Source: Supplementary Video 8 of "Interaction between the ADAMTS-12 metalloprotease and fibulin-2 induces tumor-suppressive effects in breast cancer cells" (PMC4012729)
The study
The authors make human breast cancer cell lines produce the secreted metalloprotease ADAMTS-12, the extracellular matrix glycoprotein fibulin-2, or both, and test what each does to invasion, migration, mammosphere formation and tumour growth.

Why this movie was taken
It is one condition of a migration assay (Radius 24-well kit) in which cells can move into a cell-free area. The printed label reads "MCF-7_Fibulin2_ADAMTS-12_type-I collagen": MCF-7 cells stably producing both exogenous proteins, in a well coated with type-I collagen. Empty-vector, fibulin-2-only and ADAMTS-12-only cells were the comparisons, filmed separately. Single time-lapse view on a Zeiss Axio Observer, grey image, no fluorescent marker mentioned; straight seams suggest tiled fields. Covered area was measured at 24 h for MCF-7 cells, but the movie's exact duration, frame interval and scale are not given and no clock is printed.

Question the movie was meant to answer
How do MCF-7 cells producing both proteins move on type-I collagen, and how much of the cell-free area do they cover over time?

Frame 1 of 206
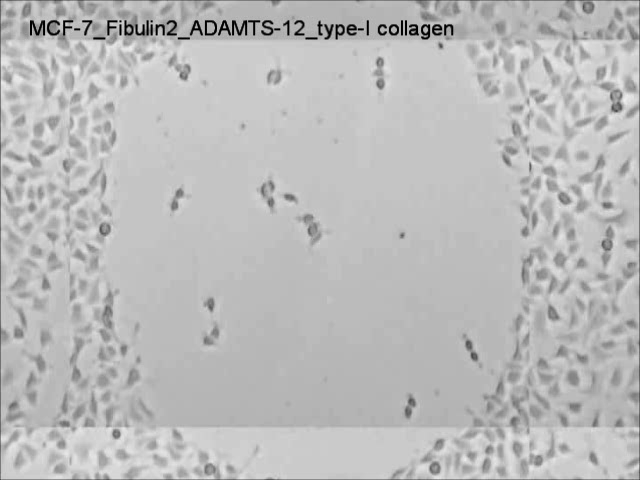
These are MCF-7 cells, a luminal breast cancer line that elsewhere keeps E-cadherin junctions, tends to stay in cohesive groups and migrates modestly. They normally crawl by extending actin-driven lamellipodia, gripping collagen through integrins such as α2β1, and contracting the rear, while junctions couple neighbours. Here they also secrete ADAMTS-12, a protease, and fibulin-2, a matrix glycoprotein, so the cells may alter the matrix they stand on and how firmly they hold it. The experiment asks whether having both proteins changes their advance over type-I collagen. In Radius assays a removable gel spot leaves the gap, so border cells should be free to move without the injury of a scratch.

The system is at its starting state: the roughly circular collagen area is still almost bare, ringed by a fairly dense but not fully sealed population of polygonal and spindle-shaped cells. The margin is mostly even, with a few border cells lying along it and only occasional thin extensions into the gap. Scattered rounded cells are probably in mitosis, or poorly attached. About ten single cells or small clusters already sit inside the gap, compact and barely spread; they could later add covered area independently of the advancing border.

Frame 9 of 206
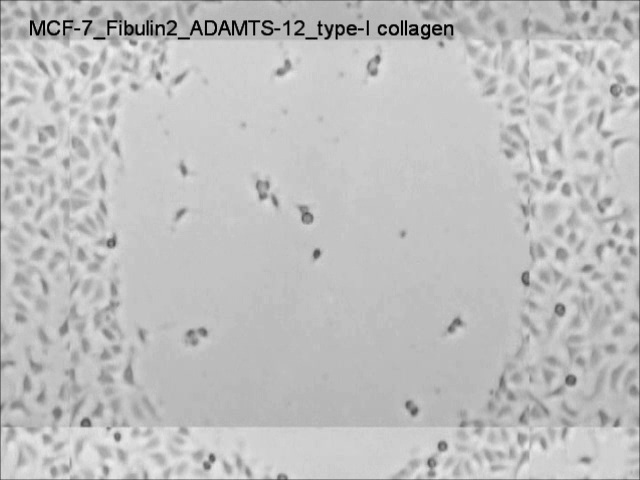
The cells are motile, but their movement has not yet become a collective advance: the main margin lies almost where it began, while the isolated cells inside the gap keep exchanging neighbours. Two cells near the left border stretch apart, briefly joined by a thin strand, and end as separate, elongated cells. Lower down, a lone cell lengthens, travels to a neighbouring pair and joins it in a compact cluster. In the central group a cell pulls away and rounds up, and the chain it left then breaks in two.

Such reversible contacts suggest that protrusion and actomyosin pulling can overcome cell–cell adhesion, which re-forms on meeting; these islands are less stably cohesive than typical MCF-7 groups. Their small footprints suggest weak spreading, perhaps because secreted fibulin-2 or ADAMTS-12 alters grip on collagen, though sparse cells may simply behave this way. At the lower left border, a few cells change shape and extend thin processes into the gap, probably probing the collagen, without neighbours following.

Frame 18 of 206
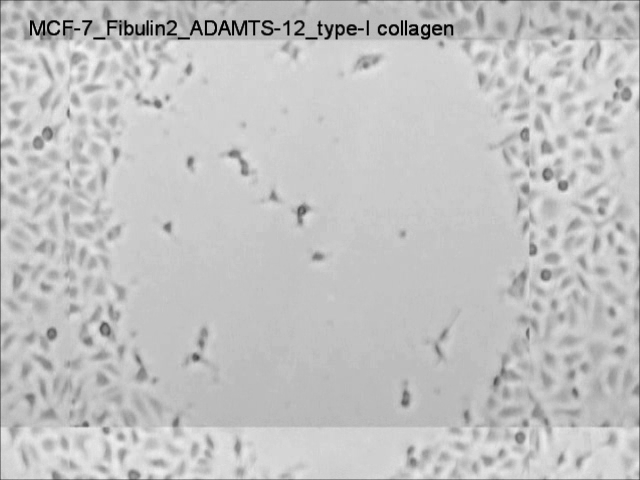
The isolated islands are changing from compact groups into elongated, branching ones, while the main margin still holds nearly the same line. The lower left cluster lines up into a chain, then puts out thin processes in several directions. The lower right group stretches into a Y with one long extension, and the upper right trio briefly branches, then flattens side by side into one broad spindle. Rac- and Arp2/3-driven protrusion, with new integrin grips on collagen, probably drives this. Small footprints therefore looked partly like early, incomplete spreading, so the earlier hint of weak grip is less secure. Cells in these chains mostly stay in contact, so their adhesions can bear some pull.

Border cells probe singly: one on the right sends a thin process into the gap, while a lower left cell slides along the margin rather than across the gap. Within the dense population, single round cells become pairs, probably completing mitosis, so proliferation may later add to covered area alongside migration.

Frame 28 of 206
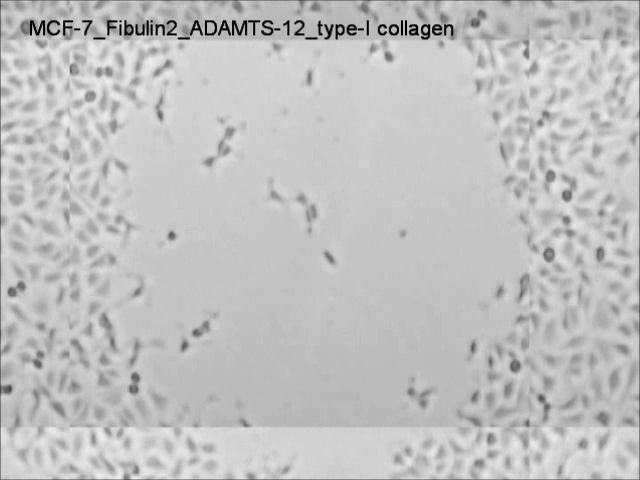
Border cells are now starting to leave the margin singly, while the islands keep trading members. On the right, a cell peels off the large border cell beside it and sits apart in the gap. At the top, the cell that moves inward alone comes from the small island near that edge, not from the border: its pair came apart, so this is an island dispersing. Several left border cells extend thin processes, making that edge more ragged, but no sheet follows. Protrusion and traction thus seem able to overcome junctional hold in individual cells without coordinating their neighbours.

The lower right Y splits: one cell travels back toward the border and the other joins the nearby pair. The upper right spindle reopens into its three cells, which shift toward the margin, so motility is not consistently inward and adds little net coverage. Elsewhere a lone cell joins the upper left chain, consistent with reversible adhesion.

In the right-hand population at least four round cells each become a doublet, and one does so at the lower left margin, strengthening the mitosis reading. The lone cell left of centre rounds up, perhaps entering mitosis or merely retracting.

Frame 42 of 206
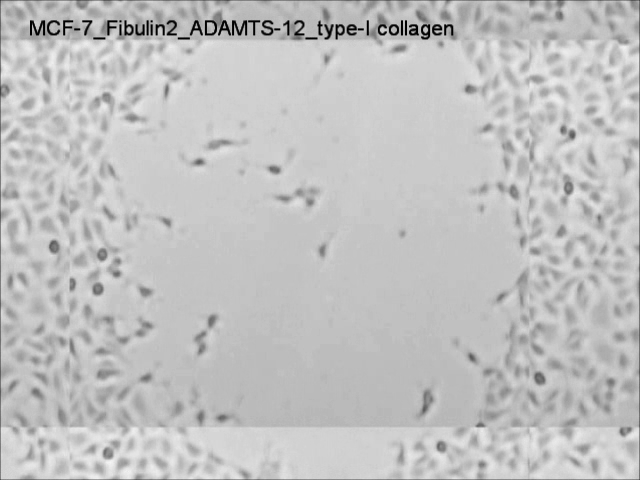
The border is roughening into short, branched outgrowths as its cells explore the collagen semi-independently, though no sheet follows. On the lower left, neighbouring cells link into a strand that reaches into the gap and then shortens, while a triangular cell above it moves out alone. Several right-hand border cells also protrude inward, but the one that had left earlier is again linked to the margin, so departure is reversible.

The islands still remodel: the upper left chain breaks up, one member travels toward the central group, and that group takes in the elongated cell beside it. Adhesion turnover and traction probably drive both, redistributing cells more than covering new area.

A left border cell stays round, then gives two small cells, so division is adding cells right at the margin. The lone cell left of centre repeatedly lengthens and shortens without dividing, so its earlier rounding was probably retraction, not mitosis.

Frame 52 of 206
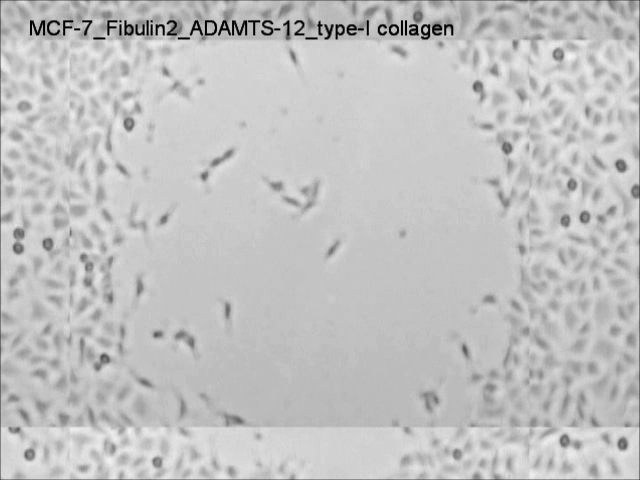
Division is now adding cells at and behind the left border faster than migration is carrying them into the gap. Three round cells there each become a doublet, and at least two of the pairs separate as daughters, while round cells have become more numerous across the population, now including several on the margin. The daughters probably crowd the edge, yet it barely advances: the triangular cell that left earlier has elongated along the border instead of continuing inward.

Cells in the gap keep linking and pulling apart. In the lower left island, one cell rounds up and a tight doublet follows, so division probably adds cells here too. Border cells briefly form a strand reaching this island; its upper member then separates, and the rest end nearer the margin, consistent with contractile pulling or directed crawling. Farther up, an elongated cell extends a long process toward the central group, retracts it, and joins its other neighbour end to end. Such links probably steer cells toward one another, limiting spread over bare collagen.

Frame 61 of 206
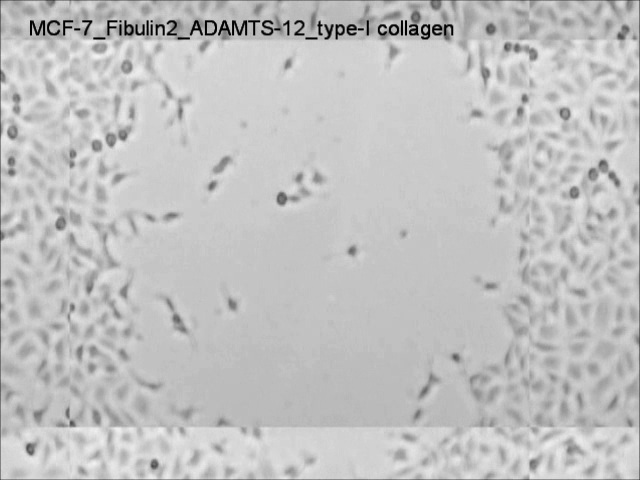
Left-border cells are now holding an outgrowth together, a step beyond lone departures but still not a sheet. The elongated cell that had been roaming there lines up with two border cells into a chain pointing into the gap, and the chain persists while its tip gains little ground. Probably the leading cell pulls while junctions and grip behind resist. Just below, the former triangular cell drifts back to the margin, so outward movement remains reversible.

The lower left island gathers, branches, then stretches into a strand; the lower right cluster lengthens into another. Such shape changes again rearrange cells more than they cover collagen, and the gap stays largely open.

In the central group, one end cell rounds up and stays round beside its neighbour, so mitosis is likely, though it has not divided yet. Round cells also line up at the upper left border, and new doublets appear in both flanking populations, extending the earlier proliferation. The lone central cell moves toward the right, trailing a thin process, likely a retracting rear.

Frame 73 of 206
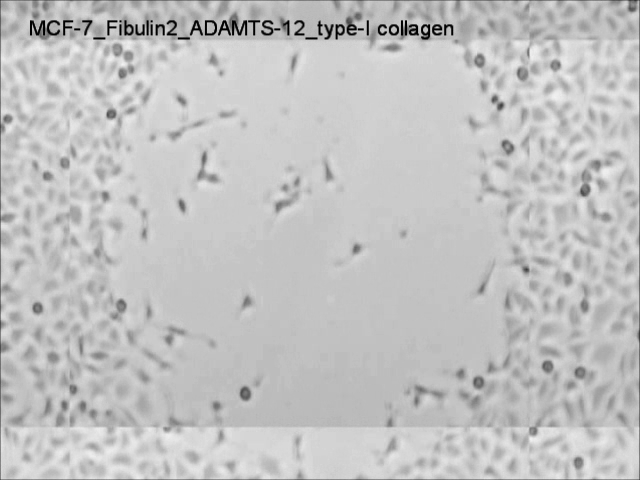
Traction now breaks the left-border outgrowth instead of drawing its cells forward, so my earlier view that the chain was holding together was premature. Its leading cell stretches, detaches and becomes a compact loner in the gap, while the followers fall back and align along the margin. Probably the leader's pull exceeded its junctional hold, and the released tension let the others recoil.

Higher up, a branched chain leaves the border, briefly touches the inner pair, then separates as a long strand lying within the gap. This group stays linked while moving, so its adhesions outlast those of the broken outgrowth.

In the central group the round cell becomes a doublet and its products respread, supporting mitosis; another member walks off alone. Round cells at the upper left margin likewise give clusters of small cells. The lower right cluster shifts back against the border. Scattering and division are thus seeding the gap's outer zone, but most collagen remains bare.

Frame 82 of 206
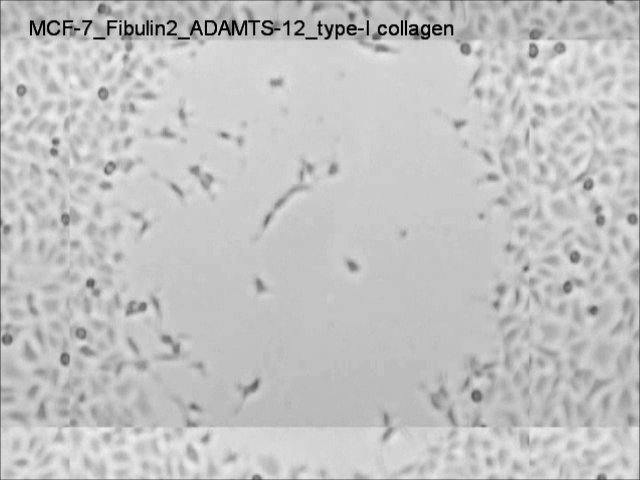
Division now adds cells within the gap itself. The round cell in its lower left part becomes a doublet, which soon lengthens and branches over the collagen, the sequence expected of mitosis followed by daughters re-forming their matrix grips. A long-rounded cell at the left border likewise gives a small cluster whose members begin to separate. Respreading by such daughters can raise coverage without any border advance.

The central cluster draws out into a long strand after briefly bridging toward its upper right neighbour, so its contacts bear pull while members crawl apart. The upper left strand breaks into separate cells, so the lasting adhesion I inferred there was only temporary. Just below it, one cell leaves a trio and rejoins within a few frames, probably through rapid junction turnover.

The lower left outgrowth and the spindle near the right border both fall back to the margin. Motility thus remains vigorous but poorly directed, and the border has gained little.

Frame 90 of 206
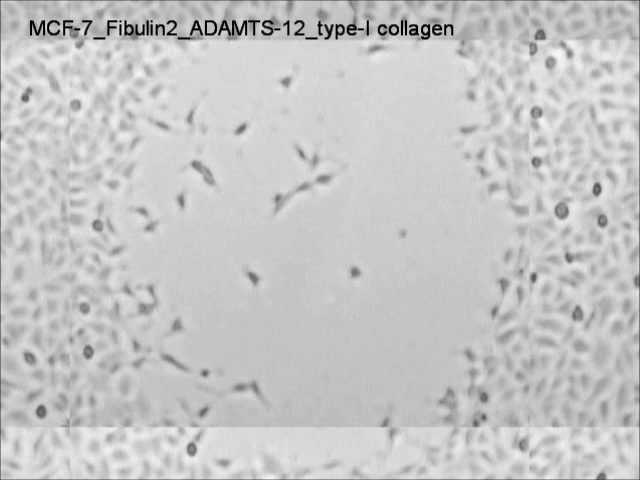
Dividing cells in the left-hand population, some distance behind its border, are completing division and regaining their hold on collagen. Three round cells there become tight doublets at almost the same moment, and by the end of the interval most have flattened back among their neighbours. At the border itself, the long-rounded cluster also spreads into angular cells. Probably mitosis loosens integrin grips, then the daughters rebuild focal adhesions and lamellipodia. Fresh round cells in the same region show that proliferation continues, yet the three pairs thicken the population behind the edge rather than moving it forward.

In the gap, the central strand shortens and joins its upper right neighbour, then branches at its far end. Its stretching last time was therefore reversible rather than a lasting separation, consistent with actomyosin contraction through re-formed contacts. The daughters at lower left extend a long process toward the border, then bend into a V, still linked. Just above them, a border pair stretches and separates, leaving a triangular cell further out. The right border, by contrast, reabsorbs its protruding spindle, so net advance remains small.

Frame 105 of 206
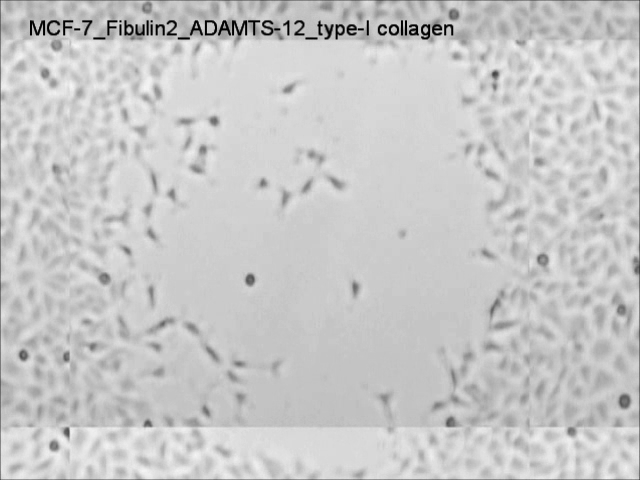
Left-border cells are now advancing as loose chains, a more sustained form of outgrowth than the earlier strands. At the lower left, the triangular cell, its elongated neighbour and nearby cells line up into a strand; it seems to lose its link to the border midway, re-forms, and ends as a longer, thinly joined chain reaching well into the gap. Probably front cells pull while junctions behind re-form fast enough to replace those that fail. Above it, border cells stretch toward the upper left islands, making an open mesh around bare collagen, so cells reach further than their covered area suggests.

In the central group, the strand separates into single cells that stay close, so its re-formed contacts were again temporary. The lone cell below that group, which long ago separated from the lower left island, rounds up early and stays round, probably in mitosis, though it has not divided yet. The loner that broke from the left-border outgrowth instead stays elongated beside the upper left islands. Two round left-hand cells become doublets, and a dark round cell at the right border probably divides too, extending proliferation. On the right, a spindle cell emerges from the margin and lower border cells send out a slender outgrowth.

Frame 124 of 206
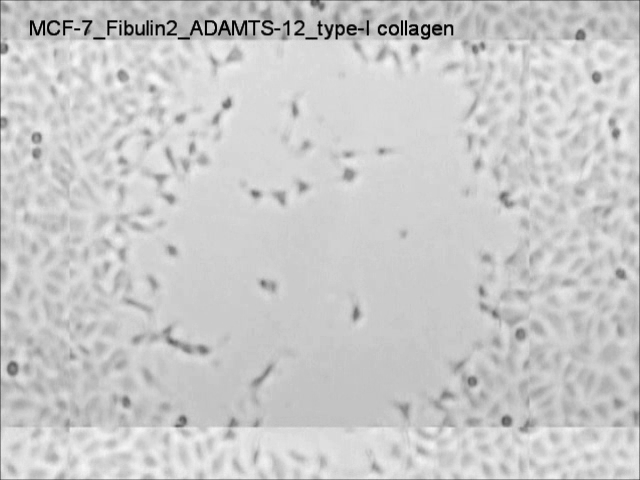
The upper left border is now gaining ground by filling in behind its scouts. Cells crowd into the open mesh I described, closing much of the bare collagen between the old margin and the islands, which the border is absorbing. Division probably helps supply these cells: a round cell in the left margin becomes a doublet and flattens among its neighbours.

The lower left chain breaks early, so calling it sustained was premature. Its rear cells gather at the margin, then realign as a shorter, tighter chain, while its tip remains a lone spindle in the gap. As before, traction probably outran junction repair. This retreat cancels the gain above it, and the enclosed gap ends almost the same size as it began the interval.

The long-rounded lone cell divides, confirming mitosis; its daughters respread within the interval but stay paired. The central group draws into a long diagonal line, then parts into a lower trio and an upper set reaching rightward, dispersing its members over collagen. A round right-border cell also divides, and cells at the top margin protrude inward. Most of the centre remains bare.

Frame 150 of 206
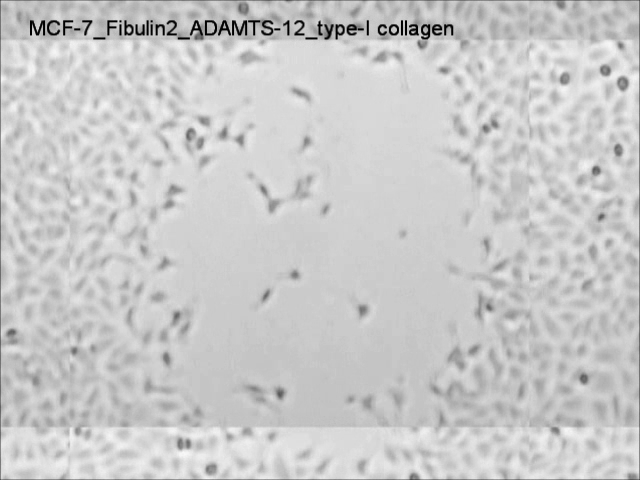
Cells in the gap are multiplying and spreading while they change partners, even during division. In the central group, one cell of the upper set rounds up beside its right-hand neighbour, loses that contact and sits apart for a short while; the trio then reaches it. It becomes a tight doublet at the end of their chain and flattens into a broad, branched patch still joined to them. The parting I described was therefore reversible, and the contact was made while the cell was still round. In HeLa cells, mitosis weakens integrin adhesion to matrix while β1 integrins strengthen adhesion to neighbours (PMC10104879), which may help here. The far end of the upper set goes its own way: one cell crosses to the right margin. The lone cell's daughters also separate, stretching into a dumbbell and pulling apart into two crawling cells, so their pairing was transient.

The lower left chain breaks up and is absorbed into the margin, while its neighbouring spindle briefly links to border cells before ending in a small detached cluster. Much of the left border looks more filled in, and a round cell there probably divides and respreads. On the right, lower border cells open a ring around bare collagen, then partly close it, and a long spindle reaches inward above. The edge thus advances piecemeal, by outgrowth and infilling, with most of the centre still bare.

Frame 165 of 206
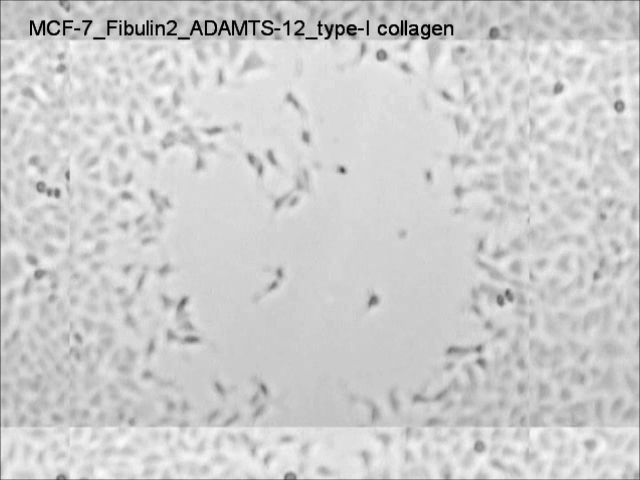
Division is now supplying cells directly at the leading margins, and their daughters take hold of the collagen quickly. A left-border cell rounds up beside the bare area, becomes a doublet, and flattens into angular cells still at the edge. The round cells higher on that margin divide or respread too, and the group then extends inward. On the right, two border cells also form doublets, and beside the lower one, cells reach into the gap. Probably integrin grips are rebuilt soon after cytokinesis, converting proliferation into local coverage.

Migration carries cells further. Two cells leave the upper left margin and cross to the central group, enlarging it without a sheet behind them, while a spindle detaches on the right. The lone cell's separated daughters crawl back into contact, so the pulling apart I described was reversible. Right of the central group, an elongated single cell vanishes from its place in the same step that a small, compact cell appears several cell lengths higher; it probably lost its grip on the collagen and was carried there. Most of the centre remains bare.

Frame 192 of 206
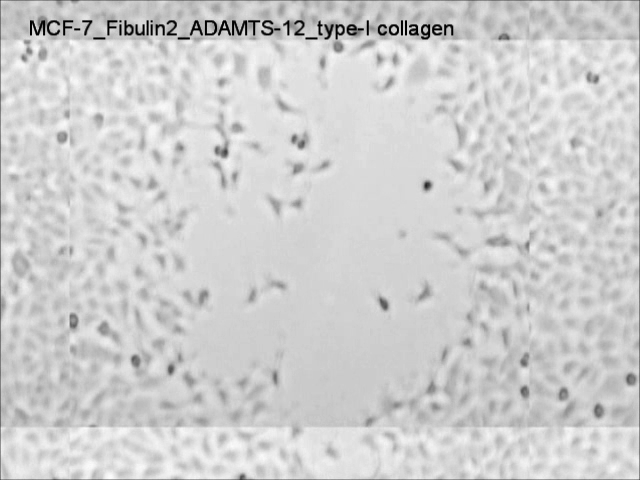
Mitosis and respreading are again adding cells at the edge and within the gap, so local coverage grows although the border gains only modest ground. Two neighbouring round cells at the lower left edge become a cluster of smaller cells and then flatten into the margin. A higher left-border cell rounds, forms a doublet and spreads. Fresh doublets appear in the upper left outgrowth and in the central group, whose other members draw apart. Daughters probably rebuild integrin adhesions promptly, keeping the newly occupied collagen covered.

At the right, spindle cells link into an inward-reaching chain, and one border cell peels off toward the lower loner. That loner rounds up early, stays round about as long as the lone cell that divided before it, then becomes a doublet, so it has probably divided. Its products stay pressed together as one compact, changing body, while the second cell nearby is the border cell.

The compact upper cell moves toward its right neighbour, the spindle that had left the right border and has now rounded too. The two touch, and from then on only one dense, round body is seen there, which neither divides nor spreads. They may be stacked, or one may have engulfed or displaced the other; poor attachment, perhaps dying, fits better than crawling. Most of the centre remains bare.

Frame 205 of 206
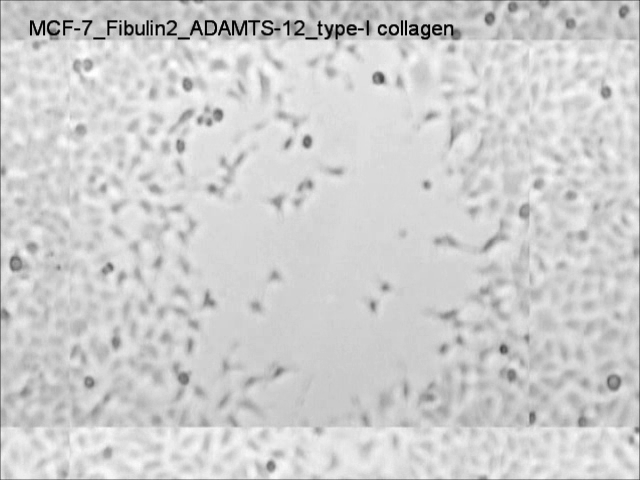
The system ends as it has behaved throughout: cells divide and rearrange vigorously, but the border closes only part of the gap, roughly half of the area first open. The lower loner's compact body rounds briefly, lengthens into a doublet and opens into two crawling cells, while its former neighbour returns to the right border. That settles my earlier doubt in favour of division. The rounding this time is far shorter than the round phase of other dividing cells here, so the daughters had probably formed already and are only now rebuilding integrin grips and parting. A central-group cell stays round and then forms a doublet, and a lower right border cell divides and flattens into the margin.

The upper left outgrowth briefly bridges toward the central group, then breaks into shorter chains, and the lower left pair stretches until it separates. Traction still appears to exceed junctional hold there, whereas the right-hand spindle chain stays linked. The dense round body never spreads, consistent with poor viability.

Most central collagen remains bare. The partial coverage combines proliferation with poorly coordinated migration; attributing it to ADAMTS-12 and fibulin-2 requires the comparison cells.

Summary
MCF-7 cells making both proteins occupy the collagen by crawling, swapping partners and dividing, not as a continuous sheet. Crawling probably depends on actin-driven protrusion and integrin grip, with E-cadherin contacts resisting separation. No clock is printed, so times are frame numbers; about every third frame repeats the one before it.

At frame 1, cells ring a nearly bare area holding about ten singles or small clusters. Up to about frame 42, these islands spread, branch and exchange members, while border cells probe and sometimes leave; about a tenth of the gap is covered, and it then stalls to frame 61. From frames 61 to 105, round cells become doublets and respread along the margins and within the gap; chains reach out from the left border, then break or retract, and coverage reaches about a quarter. By frame 124, cells fill in behind the upper left islands, but the lower left chain retreats and the gap stays the same size. To frame 205, chains still form and part, divisions continue, and the flanking population is visibly denser. The margin has advanced on all sides, but central collagen stays bare.

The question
The movie largely answers it. Movement is vigorous but poorly directed: single cells and short chains advance, reverse and rejoin, as frames 42, 82 and 124 show. By frame 205 the cells have covered roughly half of the initially open area in view (48–58%, depending on how the edge is drawn), and the gap does not close. Division contributes, so coverage is not migration alone. Without a clock or scale, I cannot give speed or say which frame is the 24 h measurement.

The companion movies on collagen, measured the same way, close further by the same frame: about 82% for control cells, 65% for fibulin-2 alone and 99% for ADAMTS-12 alone. Cells with both proteins are therefore the slowest of the four, although ADAMTS-12 alone is the fastest, so the pair does not act as a simple sum. On an uncoated well, cells with both cover only about 37%, so collagen probably helps them. Each condition is one field, starting density differs, and equal frame intervals are assumed, so this is a consistent trend rather than proof.

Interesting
1. Contacts form, stretch, break and re-form, as in the left chains (frames 61–124) and central group (82–150). Traction may exceed junction strength, perhaps because secreted proteins alter grip or adhesion. The reversibility is clear; the cause is a guess. Test with E-cadherin imaging, traction force microscopy and catalytically inactive ADAMTS-12.

2. Cells divide at the margin and inside the gap, then respread. One lone cell rounds at frame 94 and divides by 109; another rounds at 169, is a doublet by 184–187 and parts by 201. Proliferation could account for much of the coverage. I am confident of the divisions, not their share. Test by blocking division and tracking nuclei.

3. The upper left border moves inward more than twice as far as any part of the right border, where scouts and islands lie ahead (frame 124 onward). Isolated cells may act as stepping stones, through contact or locally deposited matrix. I am unsure: the lower left also had an island yet advances no further than the lower right, and starting density could matter. Test by removing or seeding islands, and by staining fibulin-2 around them.

